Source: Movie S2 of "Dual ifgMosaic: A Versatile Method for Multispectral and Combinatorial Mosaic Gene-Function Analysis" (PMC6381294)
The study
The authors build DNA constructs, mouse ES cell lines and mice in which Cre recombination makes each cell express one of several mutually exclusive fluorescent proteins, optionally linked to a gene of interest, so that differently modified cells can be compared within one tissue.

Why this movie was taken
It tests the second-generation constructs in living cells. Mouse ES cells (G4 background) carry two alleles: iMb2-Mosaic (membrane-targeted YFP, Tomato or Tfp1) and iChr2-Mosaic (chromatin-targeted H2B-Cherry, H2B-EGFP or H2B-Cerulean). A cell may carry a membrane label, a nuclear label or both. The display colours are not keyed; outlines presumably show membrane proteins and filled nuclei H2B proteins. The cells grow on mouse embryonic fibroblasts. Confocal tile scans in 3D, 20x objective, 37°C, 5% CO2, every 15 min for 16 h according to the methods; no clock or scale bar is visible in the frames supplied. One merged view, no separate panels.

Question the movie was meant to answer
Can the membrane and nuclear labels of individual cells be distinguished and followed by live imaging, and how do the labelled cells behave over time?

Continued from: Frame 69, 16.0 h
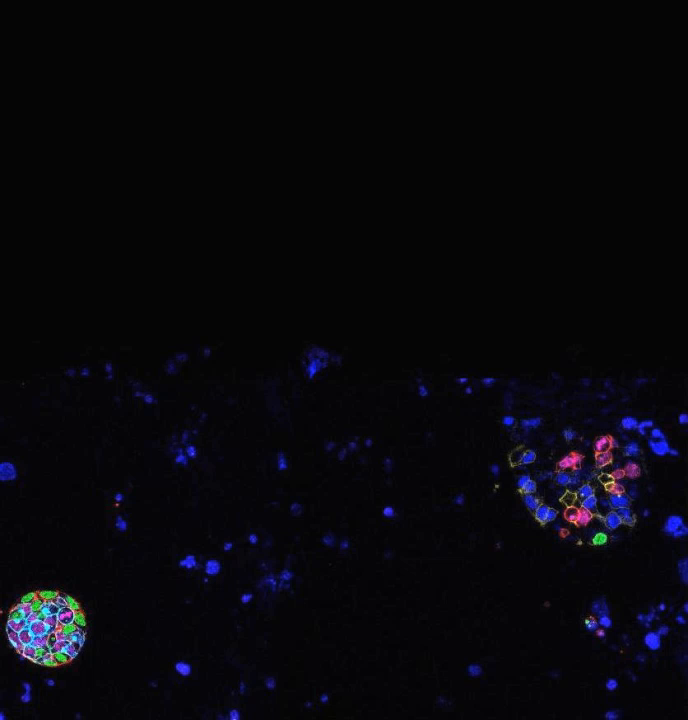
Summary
Cre recombination gives each ES cell a heritable membrane label, H2B label or both, while adhesion and actomyosin tension probably shape the colonies. At 0.0 h the colonies are already mosaic, and their cells then move, reshape and divide without visible label switching. Division is visible from the start: a chromatin bar at 0.9 h becomes two cells by 1.2 h, matching cells of the first colony round together at 2.1 h and pair by 2.4 h, and anaphase is resolved at 3.8 h. It continues in all three larger colonies throughout, best resolved at 10.8–11.5 h and 14.8–15.3 h, and daughters typically stay adjacent and become angular again within about half an hour. One large cell holds its plate from 11.8 to 12.7 h; its daughters, separate by 12.9 h, both fragment by 14.6–14.8 h. A persistently round cell had fragmented by about 7.3 h, probably dying too. The first colony sends cells outward, including a matching pair that detaches by 7.8 h, the largest colony's lower rim breaks and re-forms (6.8–10.4 h), and the small colony's section grows about threefold, becoming oval and then round. The upper tiles are blank at 16.0 h.

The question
The movie answers this with a clear yes for well-resolved cells. From 0.0 h, membrane outlines and filled nuclei are separable, and cells carrying one or both are recognisable. The paired labels make divisions readable (0.9–1.2, 4.0–4.2, 10.8–11.5 and 14.8–15.3 h): the outline reports rounding and cytokinesis, H2B reports chromatin segregation, and both daughters keep the parental combination. They also report death, when nucleus and membrane fragment together. The labelled cells exchange positions, spread, retract and divide, mostly out of step between colonies. Tracking is incomplete, because cells leave focus, same-labelled neighbours are ambiguous (the detached pair look like sisters but were not seen to arise by one division) and 15 min intervals miss mitotic steps. Without a colour key, specific proteins cannot be assigned, and the blank tiles at 16.0 h end two colonies' histories.

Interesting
1. The small colony has flattened nuclei with one H2B label around a core with another from early on (0.9 to about 10 h). The two mix around 13.2–14.8 h, and the rim bias returns by 15.8–16.0 h. This could reflect clonal growth, adhesion-based sorting or an early endoderm-like outer layer. Confidence in the early pattern is high and in its meaning low, since rotation or section changes could explain the mixing. Full z-stacks with GATA6, SOX17 and NANOG staining would test it.

2. A slow mitosis ends in death of both daughters: the plate lasts about an hour (11.8–12.7 h), whereas others resolve within one or two frames, and both daughters fragment about 1.7 h after separating. Delayed metaphase can trigger apoptosis in other cells (PMC4882748), but phototoxicity or a pre-existing defect could cause both. Confidence is high for the sequence and low for the cause, with one case. Imaging every 1–2 min at varied light doses, with caspase and p53 reporters, would help.

3. Cells of the first colony, including a matching pair, move outward yet stay together (4.5–13.2 h). Cohesion to the colony may weaken before contact within the pair does, perhaps as cells leave naive pluripotency. The movement is fairly certain, but the cause is speculative. E-cadherin and Rex1 reporters, with and without 2i/LIF, could test it.

